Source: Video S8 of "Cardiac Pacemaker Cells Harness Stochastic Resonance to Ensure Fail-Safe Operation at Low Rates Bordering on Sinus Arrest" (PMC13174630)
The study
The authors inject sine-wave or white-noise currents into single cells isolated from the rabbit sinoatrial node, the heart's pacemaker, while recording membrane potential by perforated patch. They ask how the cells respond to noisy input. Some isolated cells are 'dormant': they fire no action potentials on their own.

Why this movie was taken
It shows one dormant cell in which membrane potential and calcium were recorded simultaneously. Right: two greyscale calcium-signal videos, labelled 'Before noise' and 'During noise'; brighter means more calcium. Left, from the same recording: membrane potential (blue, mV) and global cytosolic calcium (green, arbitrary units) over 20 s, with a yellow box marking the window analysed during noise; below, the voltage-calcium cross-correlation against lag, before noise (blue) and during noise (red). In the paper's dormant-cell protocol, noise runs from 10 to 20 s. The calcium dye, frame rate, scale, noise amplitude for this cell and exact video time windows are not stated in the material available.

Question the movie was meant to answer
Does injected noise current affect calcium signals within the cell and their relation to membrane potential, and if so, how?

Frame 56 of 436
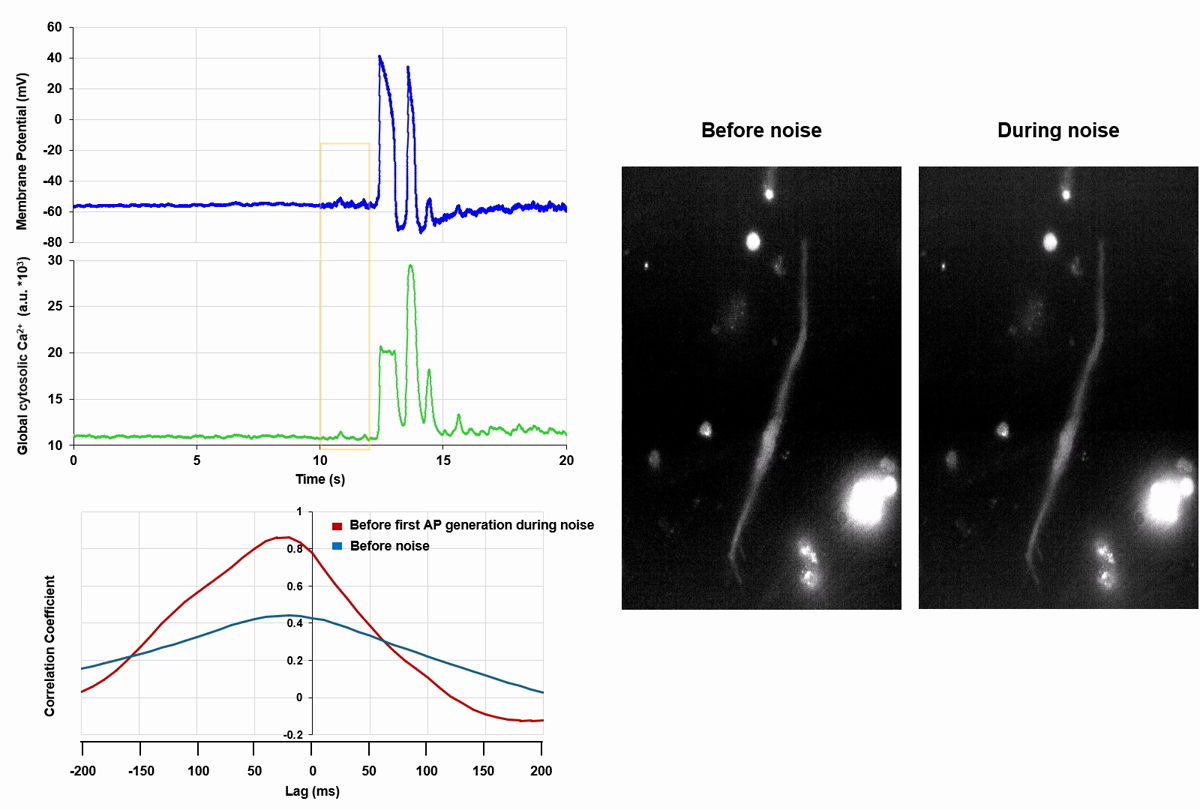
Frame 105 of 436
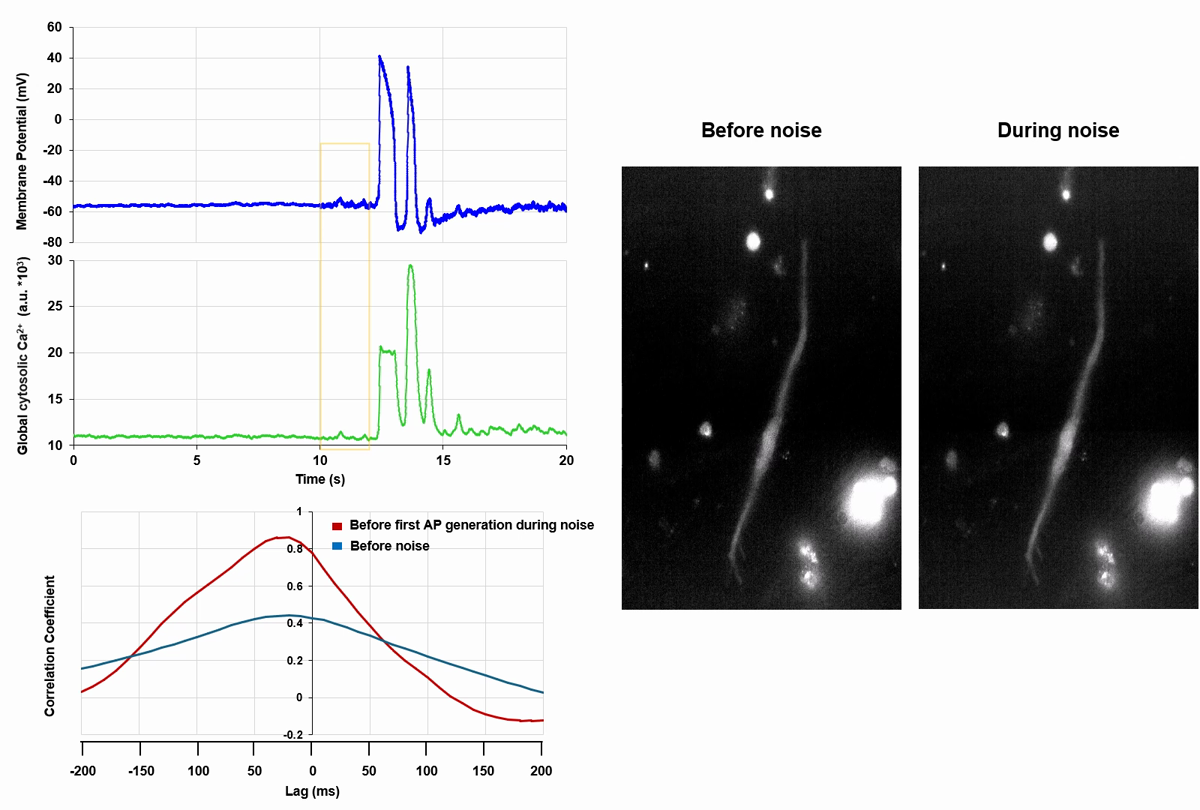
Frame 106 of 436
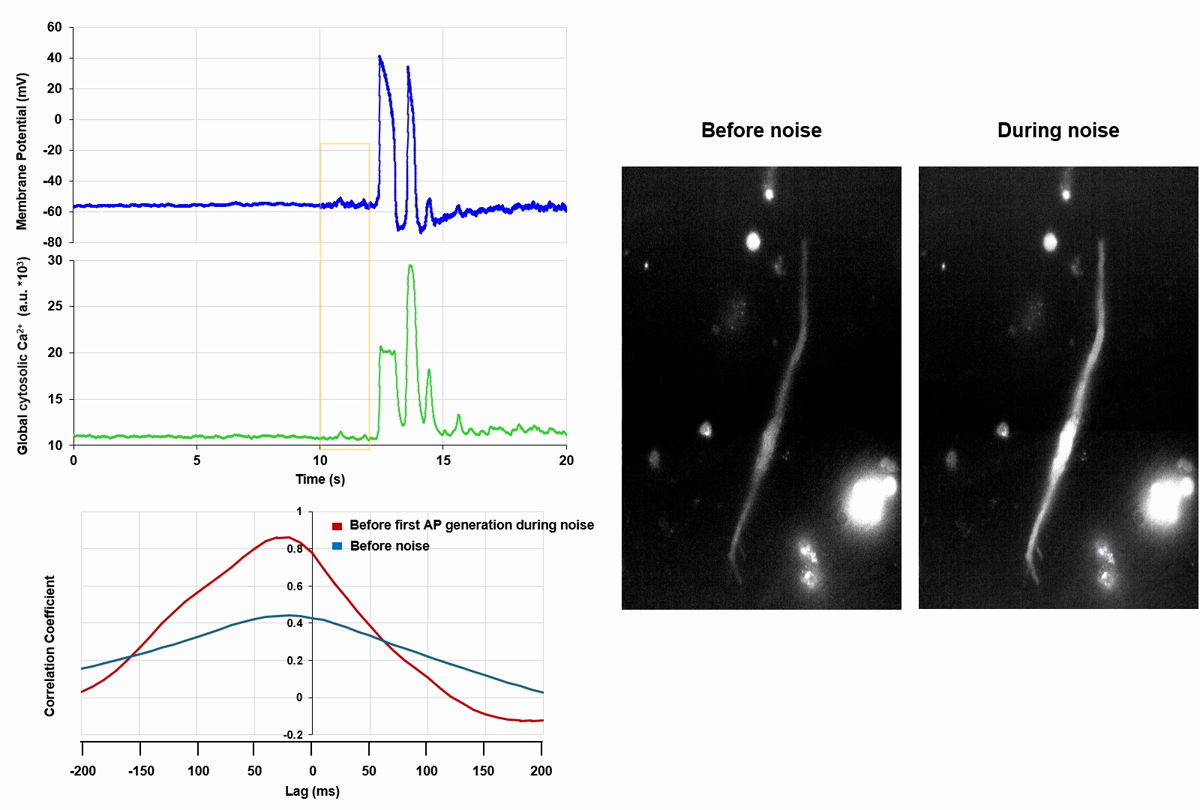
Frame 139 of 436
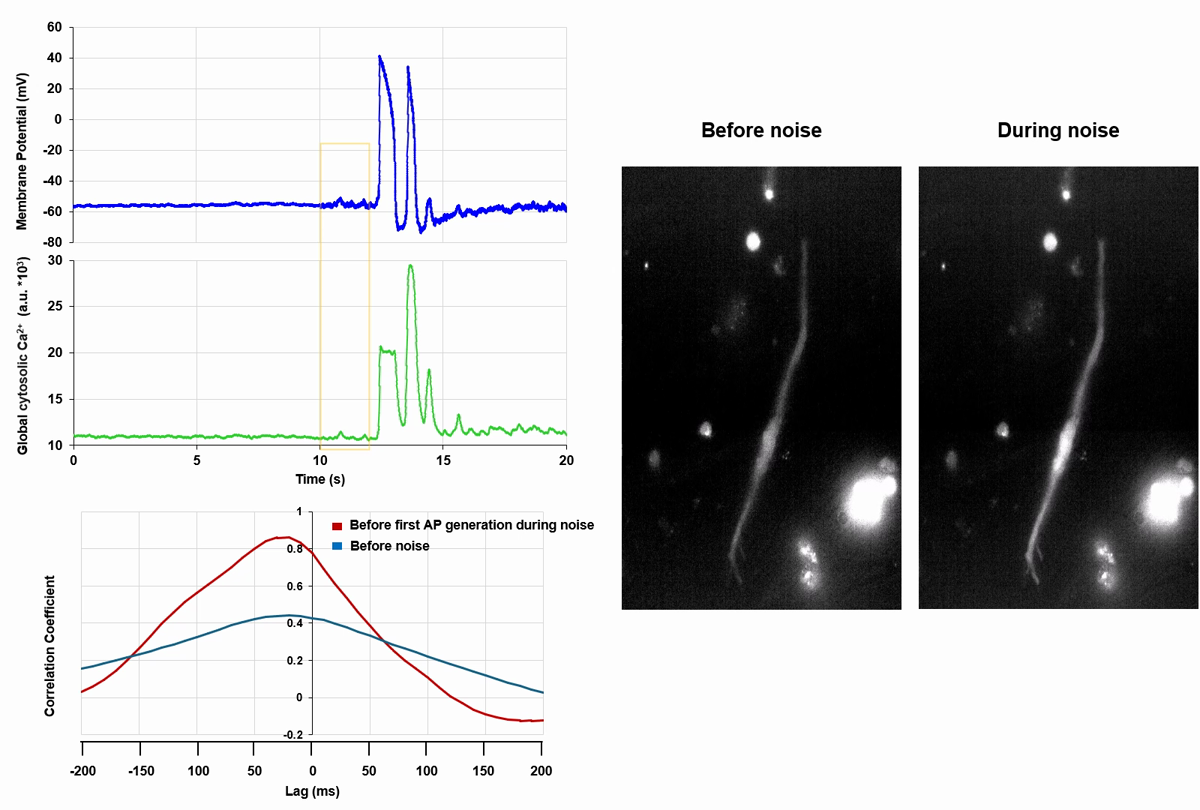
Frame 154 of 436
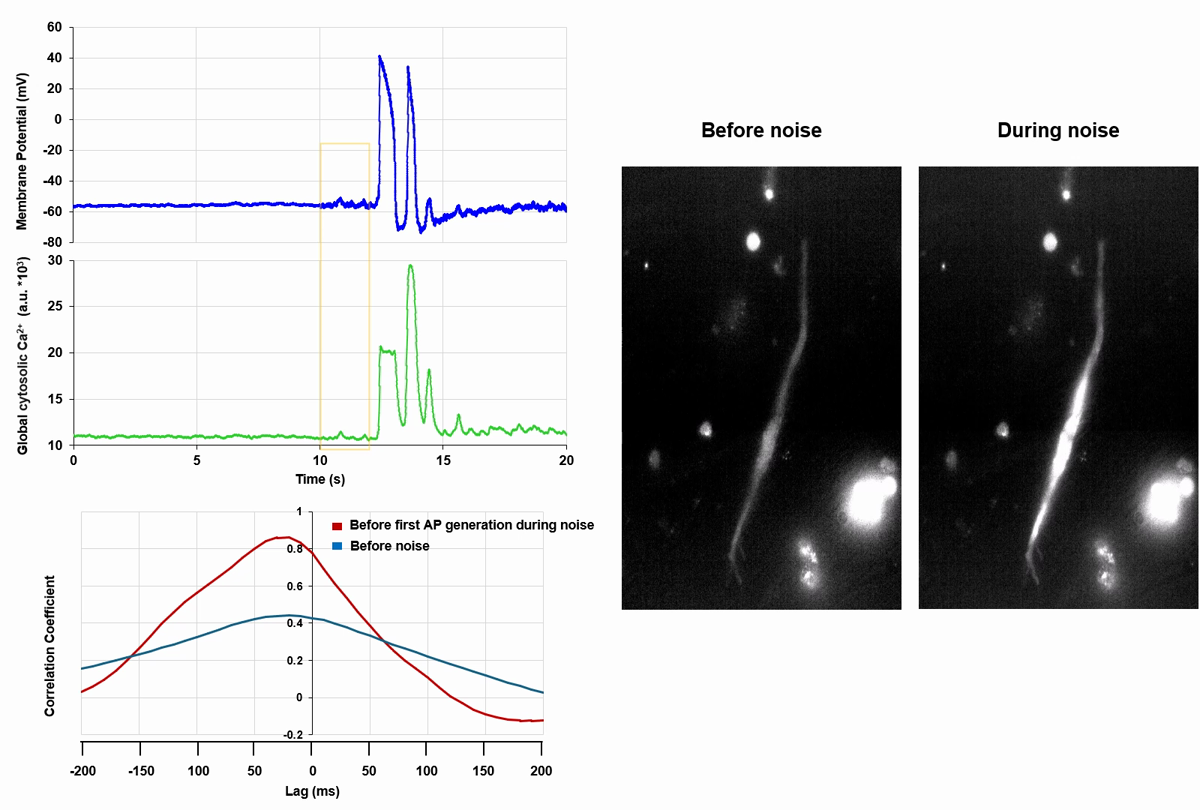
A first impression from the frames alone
Calcium responds more strongly to similar small voltage fluctuations after firing than before. Before the first beat, small depolarisations to about -51 mV gave calcium rises of about 14% and 4-8%. Late in the run, depolarisations to only about -55 mV accompany rises of 20-40% in the middle, and calcium stays slightly above its earlier level. Two beats may leave a memory lasting seconds, such as a fuller reticulum or sensitised ryanodine receptors, yet the cell does not fire. Calcium responsiveness and excitability would then be moving apart. A correlation coefficient measured only before the first beat cannot show this.

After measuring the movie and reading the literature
One cell: local calcium release after firing
In the one silent heart pacemaker cell filmed here, clear local bursts of calcium release were seen after the cell had fired two beats but not during the noise before them, and they faded over about five seconds; the cause was not tested.

What could not be tested comes first: no current, membrane-resistance or store measurement is available, no identical noise segment was repeated, and only one cell was filmed. The one comparable dormant cell in a figure, S8A, shows no clear repeat by eye. Everything below is about 1 of 1 cell.

A dormant pacemaker cell under noise fired twice, made one smaller after-response, and stayed below threshold. The first reader proposed that calcium then responded more to similar voltage fluctuations. This is partly right. High-passed calcium per millivolt was 0.133 before the first beat and 0.278, 0.237 and 0.157 afterwards, but the interval is clear of the early one in only 1 of 3 late windows. Five of 7 late events clearly exceed all 3 early ones. A plain slope without high-pass shows no change at 16.9-20 s (0.125 against 0.132). Regions disagree: the soma rises at once, the lower arm only later, and the upper end keeps rising. The quoted 20-40% mainly measures a raised baseline.

The firmer change is spatial. Local variability during pre-beat noise was 0.0226, inside the no-noise range of 0.0219-0.0250. After firing it was 0.109, falling to 0.035 by 19-20 s. Events above +15% numbered 0 in 332 no-noise frames, 0 in 76 pre-beat frames, and 16 counts in the five seconds from 15 s. At +10% there was 1 pre-beat event against 2 in the longer no-noise film, so a small effect of noise is open. Detection is poor below 15-20%. Motion and repeated frames do not explain the late events.

Loading of the sarcoplasmic reticulum by the beats is a plausible cause, not a demonstrated one. Receptor sensitisation or slowed calcium removal would look alike. Calcium release may also drive voltage; its lead was seen only by eye.

The proposed split between excitability and calcium responsiveness fails: late peaks stayed below -55 mV, and higher early peaks (-52.3, -53.8 mV) also did not fire.

The paper suggests store-based memory for cells that keep firing, plots post-beat traces in Figs 7C and S8 without analysing them, and states that noise raised local release before the first beat. This downsampled copy neither shows nor excludes that. The nearest known work, PMC3695077, describes local releases growing after each beat in firing rabbit cells. What remains new is a several-second tail in one dormant cell. Verdict: real in this cell, familiar in kind, cause untested.

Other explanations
1. Voltage denominator (25% as main cause of the gain change): after-hyperpolarisation (-60.7 mV at 14.9-16.9 s) with raised K conductance would shrink voltage per current. For: voltage SD falls from 0.98 to 0.78 by 18.3-20 s. Against: SD is 1.31 and 1.01 in the two windows where gain is highest, and it cannot make local spots. Resistance untested.
2. Local releases themselves inflating the whole-cell ratio, with unchanged voltage-to-Ca gain (35% for the gain change): For: the lower arm, with few spots, shows no rise at 14.95-16.5 s. Against: lower arm rises to 5.6 at 16.5-18.3 s.
3. Dye nonlinearity or raised baseline (10%): baseline up 10-13%; gain falls while baseline stays up.
4. Larger injected current late (5%): fast-noise band nearly unchanged. Similar peak times in other cells suggest a replayed waveform, by eye only; the current is not plotted.
5. Motion, focus, bleaching, repeats (5%): shifts at most 0.2 px off the tip, stable debris. Late frame noise is 19% higher, far less than the 1.6-4.8x local SD.
6. Chance between noise segments (20% for gain, under 2% for local events): 3 early and 7 late events; 2 of 3 late slope CIs overlap the early one.

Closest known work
NEAREST: PMC3695077 (opened), firing rabbit SAN cells: local releases emerge as the AP transient decays, become larger and longer through diastole as conditions such as SR refilling wax, and refilling depends on Ca influx. Same: local release follows a beat. Left as new: a dormant cell under noise, a tail of about 5 s without further beats, and the comparison with noise before any beat, in one cell.
PMC13174630 (source, opened): same recording; SR-load memory proposed for persistent firing; no comparison of local release before and after a beat.
PMC8063038 (opened): dormant guinea-pig cells have small disorganised local releases that grow with cAMP and reverse on washout; cites Kim 2018 that dormant SR content is comparable to firing cells, which argues against low load as the reason for dormancy. Differs: drug, not beats.
PMC8069964 (opened): review; dormant cells have smaller, desynchronised local releases.
PMC5612473 (opened by keyword, no match): abstract only used.
Activity-dependent SR loading is textbook knowledge.

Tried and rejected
Plain whole-window slope without high-pass: mixes slow repolarisation with fluctuations; it gave only 0.132 early against 0.125 at 16.9-20 s, i.e. no gain change, which goes against the reading; linear detrending gave 0.132 against 0.183. Pixel-gain script failed after printing local results, redone in a check. First plotting script failed on import. Pixel lags (0 early, 2-4 frames late) not used because they depend on the frame-time fit. Rows above about 60 discarded (faint, moving tip). Searches in checks found no direct match. S7 cannot test the post-AP state.

